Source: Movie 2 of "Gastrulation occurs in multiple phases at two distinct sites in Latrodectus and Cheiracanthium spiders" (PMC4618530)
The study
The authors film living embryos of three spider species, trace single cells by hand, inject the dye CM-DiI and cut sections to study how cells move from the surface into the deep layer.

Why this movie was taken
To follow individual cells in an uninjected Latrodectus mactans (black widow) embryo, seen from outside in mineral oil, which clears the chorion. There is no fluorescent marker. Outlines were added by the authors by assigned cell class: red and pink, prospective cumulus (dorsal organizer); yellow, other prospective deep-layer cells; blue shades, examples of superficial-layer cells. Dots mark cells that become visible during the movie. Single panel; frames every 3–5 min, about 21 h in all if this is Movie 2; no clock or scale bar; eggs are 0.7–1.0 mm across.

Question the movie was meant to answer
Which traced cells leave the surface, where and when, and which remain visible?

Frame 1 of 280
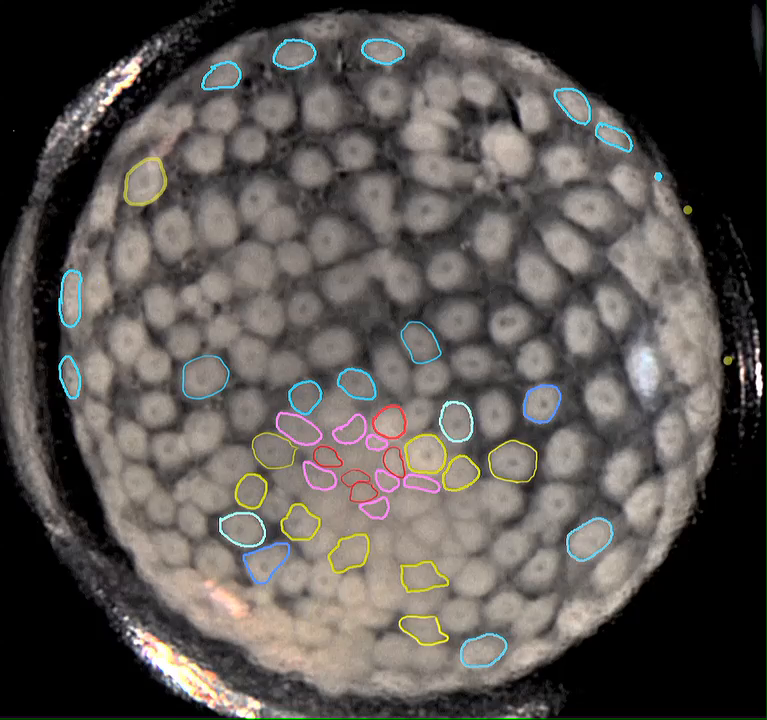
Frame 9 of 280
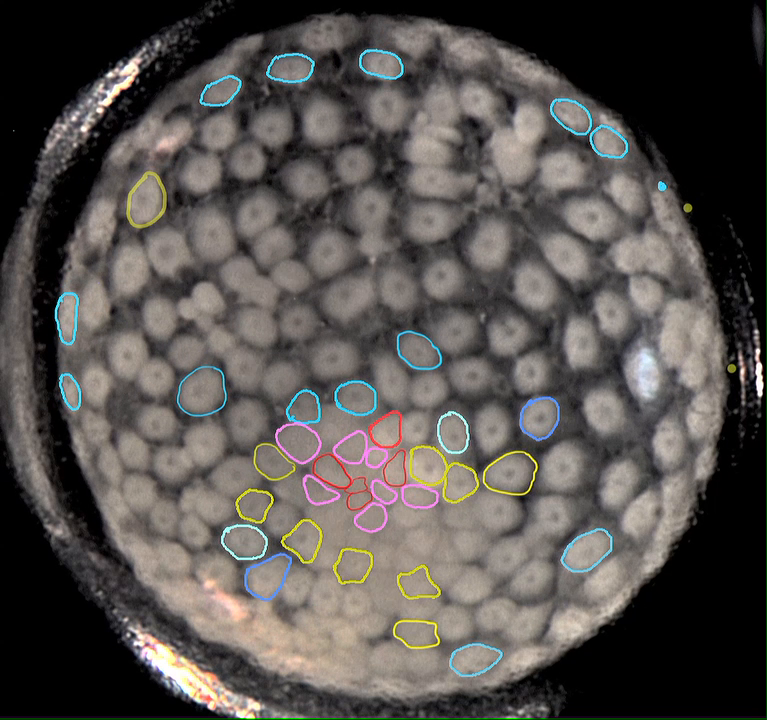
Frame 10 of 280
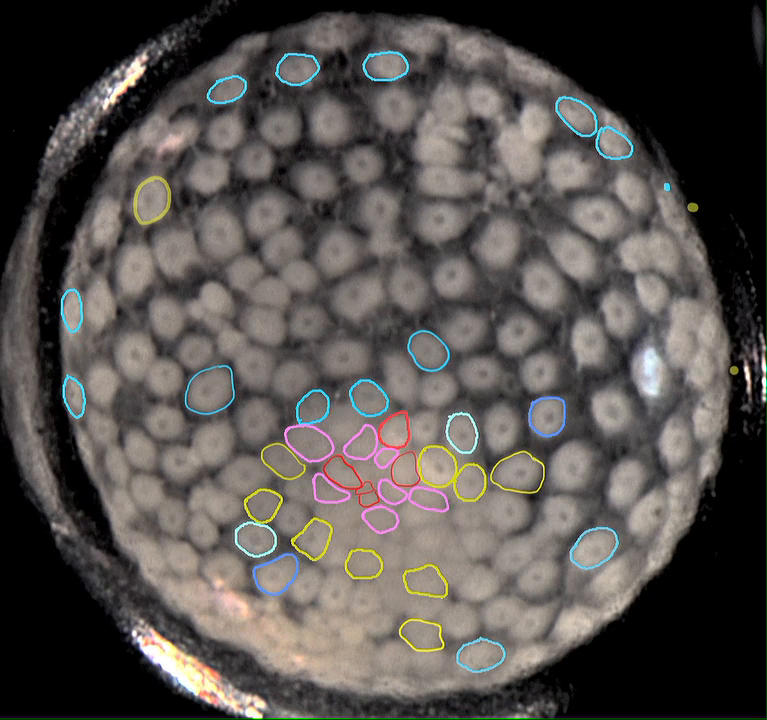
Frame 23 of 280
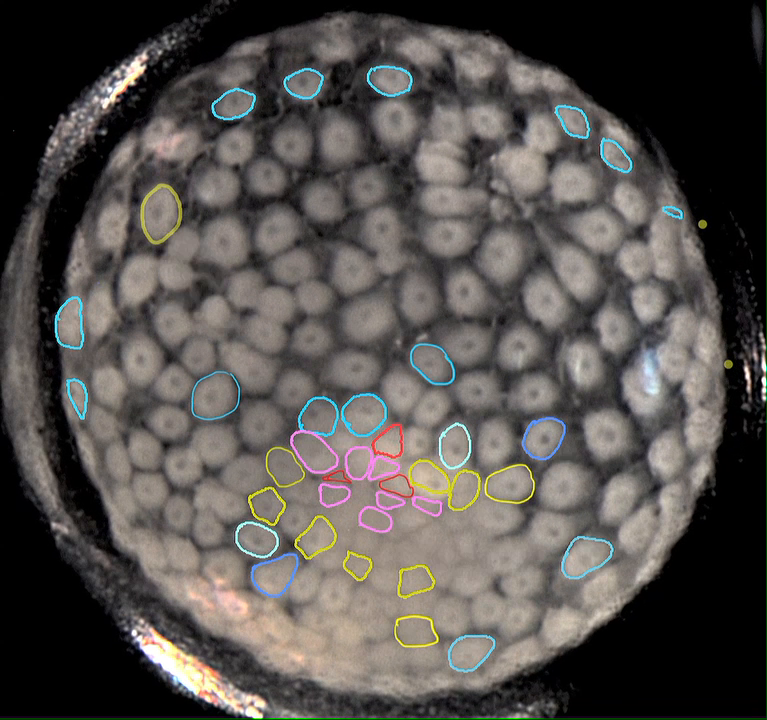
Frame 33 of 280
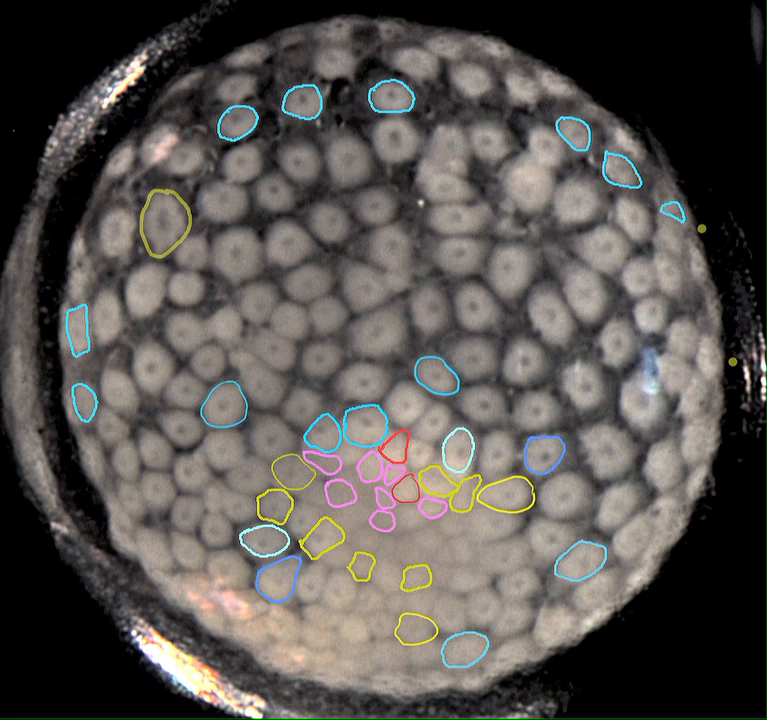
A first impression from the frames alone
A second, untraced rosette closes over a cluster of small fragments, far from the cumulus site. Seen: from frame 1 a stack of flattened cells on one side and wedge-shaped cells on the other point toward one spot holding small granular fragments. Around frames 40-68 a bright, nucleus-poor mass swells beside it and the fragments become hard to find (about 64-72). At about 72-110 pale cells meet in a star-shaped mass, and by about 120-136 ordinary small cells occupy the place. The notes treat parts of this only as a blurred patch or division. Inference: this may be local closure of a gap left by dying, extruded or poorly cleaved cells, or a small second focus of cell convergence, possibly with cells stacked underneath. It matters because the movie's conclusion of one visible exit site rests on traced cells only, and none was traced here.

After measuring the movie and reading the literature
Spider embryo closes over stray cell fragments
In one black widow embryo, a small gap holding tiny cell fragments, far from the main entry site, closed over several hours and left a lasting pale spot; nine of ten bodies followed around it stayed visible or divided at the surface, one thin sliver was lost, and no view in depth exists to say why.

No depth view, cell-death label, complete lineage or sibling set was available, so the cause of this event is untested. What follows concerns one site in one embryo.

The black widow germ disc condenses from large, spaced blastoderm cells, and the authors traced chosen cells to see which sink inside. The first reader noticed an untraced site where cells surround fragments that later vanish.

The site is real. In frames 1-60 granular pieces sit in a dark gap between flattened cells and a bright cell with no clear nucleus, and travel with the tissue. Their fine texture, in the top few percent of the disc at frames 8-58, falls unevenly and is ordinary by 120. A pale patch remains to frame 199, with a dip in relative brightness at frames 90-106.

Its meaning is modest. A tissue ring around the site shrinks about as much as the disc median before frame 61 and less than most sites later, whereas a blastopore ring roughly halves in each short window; outlines drawn there make that control imperfect. The radial pattern scored high in three of five frames and low in two, and failed to find the blastopore, so it decides nothing. Of ten bodies followed by eye, six stay recognisable to frame 121, three divide at the surface and one, a thin crescent, is lost. Opaque material was present from the first frames.

One tempting event was a trap. A dark dot resembling a nucleus seems to cross a neighbour and settle among the fragments. It stays at pixel (502,322) while tissue slides beneath, so it is a speck (also).

I favour closure of a local flaw during general condensation, at about 55%. Where the fragments came from is inferred. The live rival is early ingression: the crescent shrinks to a bead beside an opaque mass, as a constricting surface would, and brightness rises as fragments go. But no nucleus was seen in it.

Fig. 3 shows this embryo without marking the site, and the text read does not discuss it. The paper does cite small opaque spots of early ingression in other spiders, not observed in Latrodectus. Normal blastoderm gaps are known in Parasteatoda. The one other movie that could test this shows no such cluster, at lower resolution. New here is only an unmarked fragment-filled gap closing into a pale spot; it does not overturn the paper's conclusions.

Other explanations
1) Early ingression of one or a few cells away from the blastopore: about 25%. For: 1 of 10 bodies, F, shrinks from a crescent to a bead by about f36-60 and is lost about f66-82 beside a nucleus-poor mass; a lasting pale spot. Against: no nucleus identified in F or the fragments; 0 nucleated cells seen to leave; no excess convergence. Untested in depth.
2) Dying cell or extruded pieces engulfed or covered by neighbours, as the main cause: about 15%. For: granular pieces, gradual loss. Against: no death label; no piece seen inside a cell.
3) Second organizer or ectopic cumulus: under 2%. No migrating bulge seen from the site, no excess convergence, one cumulus outlined in Fig. 3.
4) Optical artefact for the fragments: about 1%, since they move with the tissue. The dark 'migrating nucleus' is a separate matter and is a fixed speck.

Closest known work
Nearest opened: PMC4618530 itself. Same: small opaque spots away from the blastopore, reviewed for other spiders. Differs: it says none in Latrodectus, and mentions no fragments. Left as new: one unmarked fragment-filled gap closing into a lasting pale spot in one L. mactans embryo; ingression is not shown.
PMC4982120 (opened by word search only): Parasteatoda; a few membrane-surrounded gaps in the normal stage 2 blastoderm, large gaps with yolk after cytochalasin. Same: gaps before condensation. Differs: no fragment cluster or its closure in the passages read.
PMC7128004 (opened by word search only): tarantula; a passage mentions white spots before the primary thickening, and cumulus grafts. Same: pale spots. Differs: species; no fragment closure in the passages read.
PMC7128006, PMC5574703 (search results only, not opened): axis duplication, cumulus specification.

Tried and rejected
Nucleus moving between cells: rejected, fixed speck. Its recurrence in the later movie is at the same pixel; identity of that egg rests on the chorion match (0.77, offset 1,-2) and look, since the reflection match failed (0.44, offset 58,-40). Second convergence focus: not supported over any of three windows; the strongest contraction lay below the blastopore point chosen, so that control is only approximate. Radial score: unstable and blind to the blastopore, not used either way. Mean inside/outside intensity, 0.98 to 1.26: confounded by gap filling and the nearby disc edge, replaced by percentiles at matched height. Texture-map maxima lie mostly next to drawn outlines or the disc edge, so only local values were used.

